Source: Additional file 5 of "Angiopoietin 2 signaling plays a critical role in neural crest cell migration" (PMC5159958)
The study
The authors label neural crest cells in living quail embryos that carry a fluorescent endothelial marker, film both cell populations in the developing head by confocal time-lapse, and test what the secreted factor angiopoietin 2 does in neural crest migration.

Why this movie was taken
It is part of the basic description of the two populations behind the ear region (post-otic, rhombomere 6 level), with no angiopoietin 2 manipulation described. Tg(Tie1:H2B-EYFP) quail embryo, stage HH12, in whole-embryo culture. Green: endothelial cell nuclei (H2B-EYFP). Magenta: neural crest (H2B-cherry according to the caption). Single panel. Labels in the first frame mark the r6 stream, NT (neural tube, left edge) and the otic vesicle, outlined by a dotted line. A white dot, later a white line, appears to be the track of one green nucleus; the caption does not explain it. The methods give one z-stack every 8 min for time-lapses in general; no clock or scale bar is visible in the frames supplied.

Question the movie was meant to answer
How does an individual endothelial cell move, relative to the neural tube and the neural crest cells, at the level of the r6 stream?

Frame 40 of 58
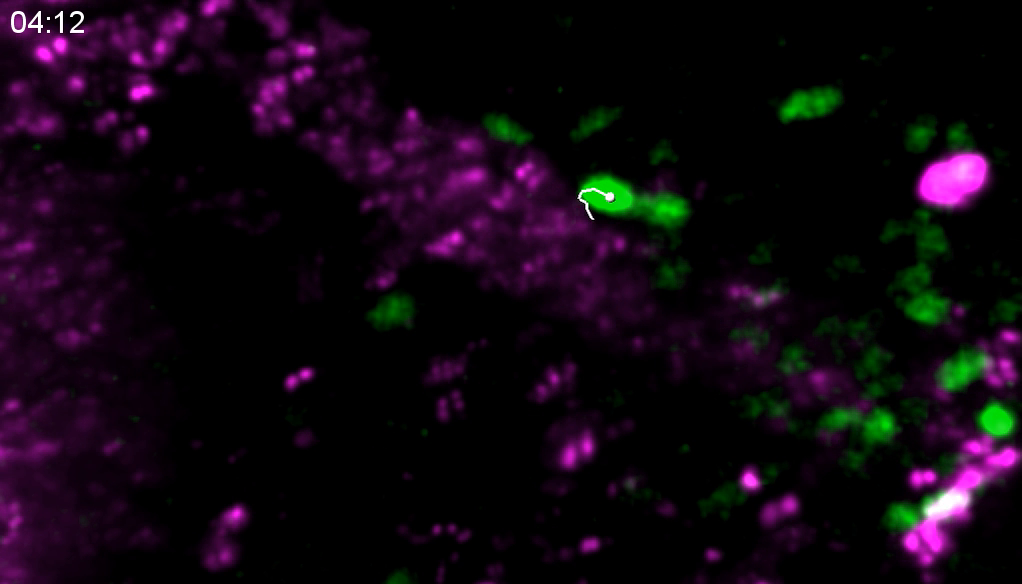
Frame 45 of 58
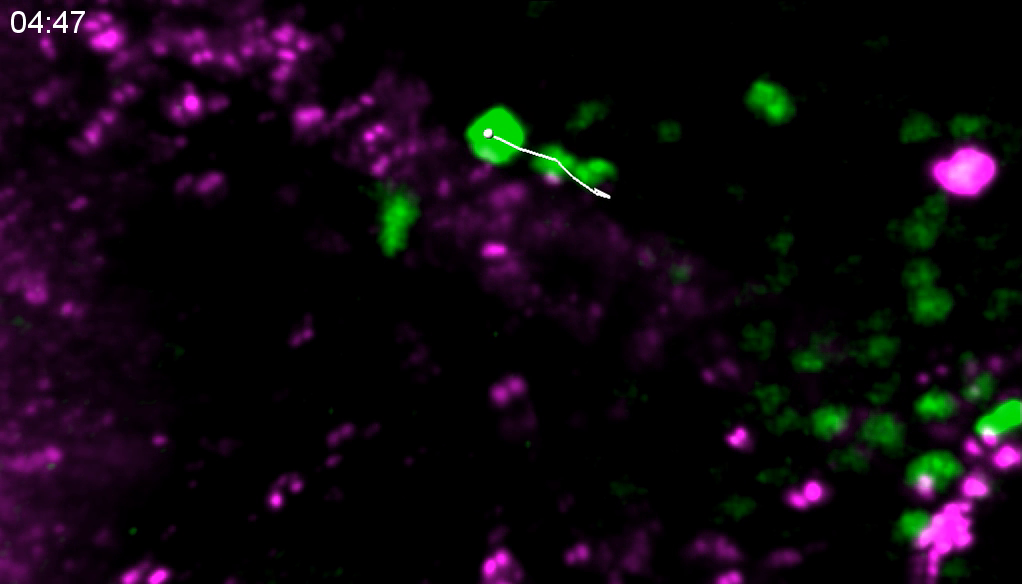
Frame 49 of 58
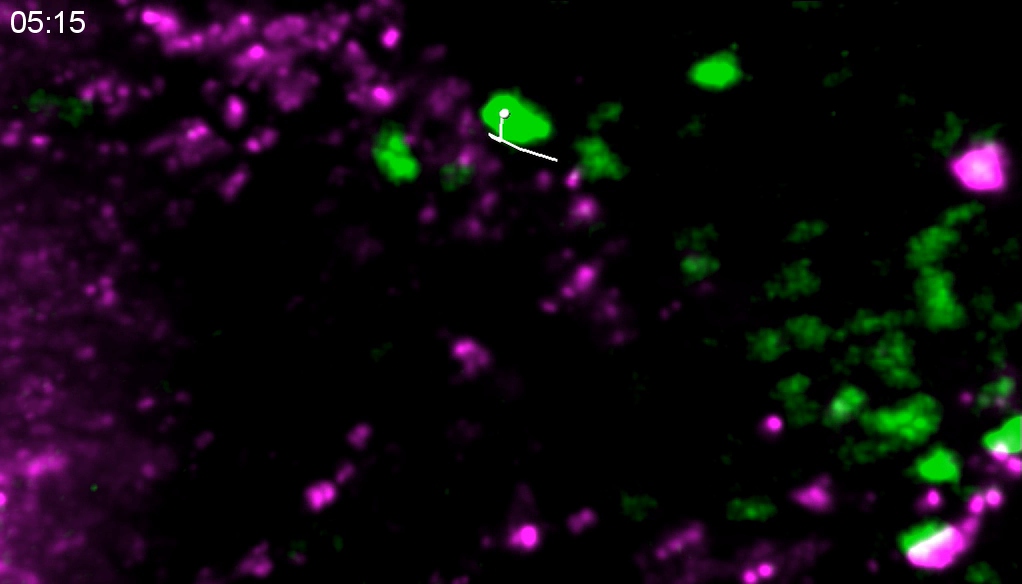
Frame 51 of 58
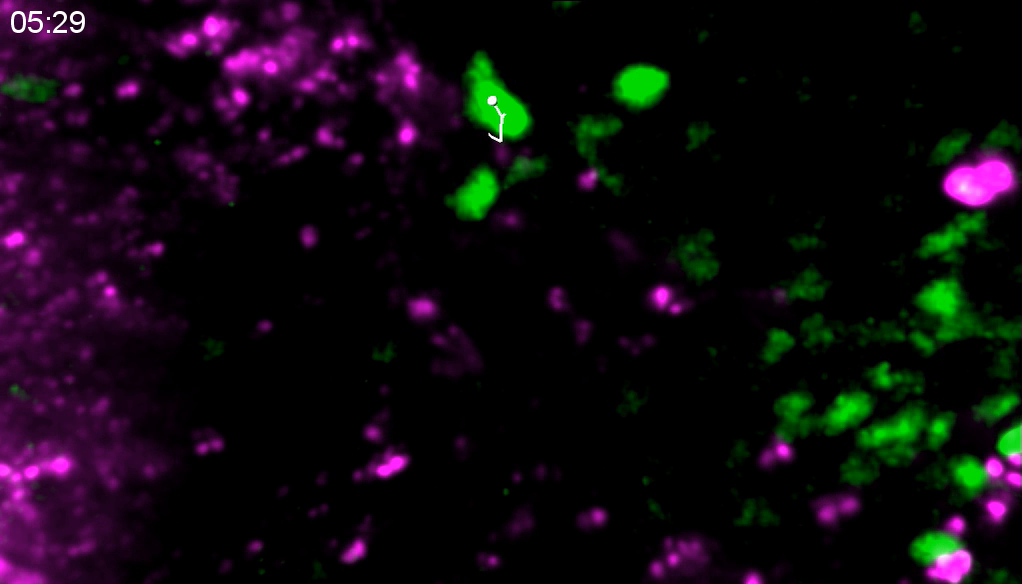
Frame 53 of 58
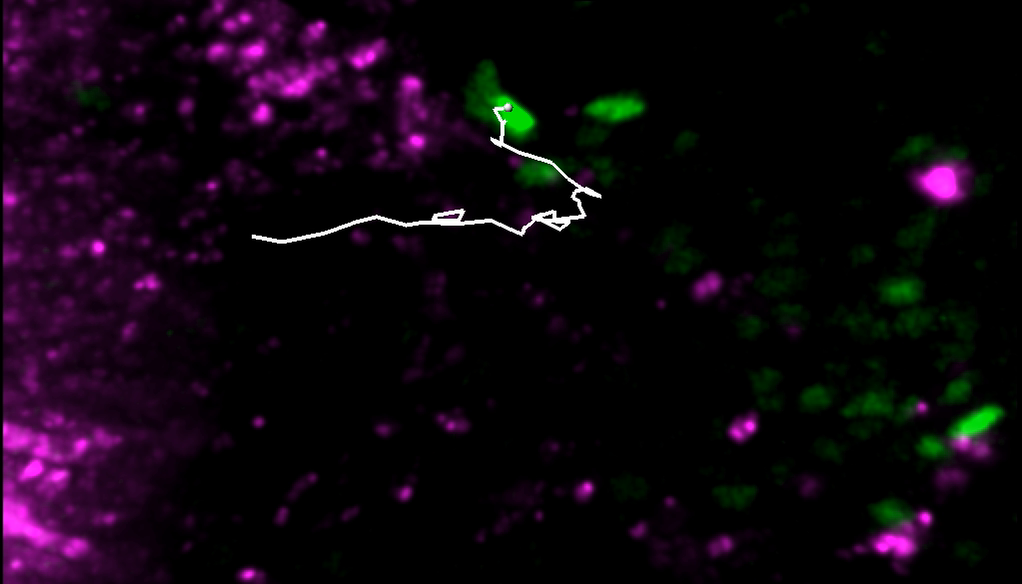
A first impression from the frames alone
Three endothelial cells converge from three directions on one spot at the stream edge, and the otic-side cell turns inward before the marked cell does. Seen: the bright endothelial nucleus in the otic territory is roughly stationary until about 3:44, then moves toward the neural tube with few interruptions until 5:36. The marked cell reverses only after 4:12. From about 4:33 a third nucleus, first clear at 4:12 on the far side of the stream, crosses toward the ear and by 5:01-5:15 lies close to the marked cell. The large ear-side crest nucleus does not shift toward the neural tube with them up to 5:29, and the crest stream thins at this site over the same period. Inference: the retreat may be part of local recruitment or vessel assembly at a shared site, and not a private reversal by one cell. A common cue, endothelial-endothelial attraction, or space vacated by crest would each fit. Chance with so few cells remains possible.

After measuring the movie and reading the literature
Three vessel cells gather beside the developing ear
In one living quail embryo, three vessel-forming cells from different sides end up loosely grouped between a stream of neural crest cells and the ear rudiment, but one slides past another instead of meeting it, and ordinary early vessel assembly or chance would explain it.

Three endothelial cells end close together beside the ear rudiment, but what brings them there cannot be tested in this movie: it is flattened, shows only nuclei, and records one gathering in one embryo.

The authors followed one endothelial nucleus that travelled outward with neural crest and then turned back. The first reader noticed two others, one in ear territory and one on the far side of the stream, and proposed that all three converge on one spot, the ear-side cell turning first.

All 3 of 3 pair distances shrink between frames 40 and 52, from 218, 243 and 461 pixels to 118, 82 and 103. Simple drift does not explain this: a large crest nucleus nearby moves the other way, and of 18 other endothelial tracks further out 11 move away and 1 toward the site. Only three other tracks start nearby, too few to judge.

The evidence against a true convergence is substantial. Randomised headings match the observed closeness in 8-10% of trials at frames 48 and 49, the window the reader named, and it becomes unlikely only in the last two frames (0.6% and 0.3%). If only the third cell is randomised, the final figure is 7%. The cells were picked after viewing. In those last frames the third cell slides beneath the marked one and comes out on the ear side, its nucleus never touching. The ear-side cell stalls while the marked cell retreats and advances after it stops. Its claimed lead lies within tracking jitter. Passing without contact is part of the reader's own refutation criterion, though cell bodies are invisible.

I favour ordinary vessel assembly along the border between stream and ear, at about even odds, with chance next. The overview movie has endothelial nuclei in a row on that border, but the row is there from the start, fluctuates and spreads. Neither it nor the other two movies opened shows three-direction convergence. Crest does thin at the site without bleaching, but that is timing and not cause.

The paper reports the marked cell's reversal and return, and chains beside the r4 stream. Additional file 6 shows neighbouring nuclei without annotation. The nearest independent paper, on the same quail line, describes endothelial cells switching direction, moving oppositely and coalescing into vessels. What is left as new is the setting, in three cells. Depth, contact and mechanism remain open.

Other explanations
1. Independent motion or chance, about 35%. FOR: P=0.08-0.10 through frames 48-49, only-T-random P=0.07, x-step correlation -0.23, T passes M, post-hoc choice; M and O move in the usual inward direction. AGAINST: P=0.003 at frame 52 with all headings random.
2. Space vacated by crest as main cause, about 10%, possibly a contributor. FOR: crest signal falls about threefold; the authors say the marked cell moved to a sparse region. AGAINST: O comes from territory with little crest. No test separates cause from coincidence.
3. Attraction between endothelial cells or a shared secreted cue: possible mechanisms inside the best explanation, untested. FOR: T stays beside M for five frames. AGAINST: it then moves past, and M and O are not coordinated.
4. Tissue deformation or drift, up to 5%. AGAINST: crest reference and far tracks move otherwise. Unlabelled local tissue was not measured.
5. Cells at different depths, only overlapping in projection: cannot be excluded and would not conflict with 1. T's peak rises from 82 to 204 over frames 40-42, which could be entry into depth or rising reporter.

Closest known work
PMC2939056 (opened in passages), nearest independent paper: same quail line; individual endothelial cells switch direction, move oppositely even in one vessel segment, and coalesce into vessels. Differs: vascular plexus and aorta of the trunk and extraembryonic region, no crest stream.
PMC5159958 (opened; source): same movie, marked cell only; r4 chains (Fig. 2).
PMC6594931 (opened): U-turns and inferred attraction between endothelial cells passing each other. Differs: mouse aortic explants in vitro.
Not opened, search results only: PMC2528254, PMC3176223, PMC4468421, PMC8863375.
LEFT AS NEW: only the setting, three endothelial nuclei from both sides of the post-otic crest stream ending near each other, including one that crosses toward the ear, in one embryo.

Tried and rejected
Rejected: simple drift as the cause (crest reference nucleus, phase correlation, far tracks); bleaching as the cause of crest thinning (neural tube rises); synchronous motion of M and O (they alternate, r=-0.23); nuclear contact at one point. Abandoned: microns and speeds, because scale bars and clock are inconsistent. Corrected from my first version: I had quoted the MOESM1 row area only from frame 49 to 97 (382 to 1856 px), which hid the high start (1071 at frame 1) and the dip to 100 at frame 25; and I had quoted chance only at frame 52, which hid P near 0.1 at frame 48. Automated linking split O at frame 40 and started T late, so distances use tracks assembled by hand from detected peaks and the overlay dot; T has three steps of 65-73 px against a usual 10-30, with no other bright candidate nearby.

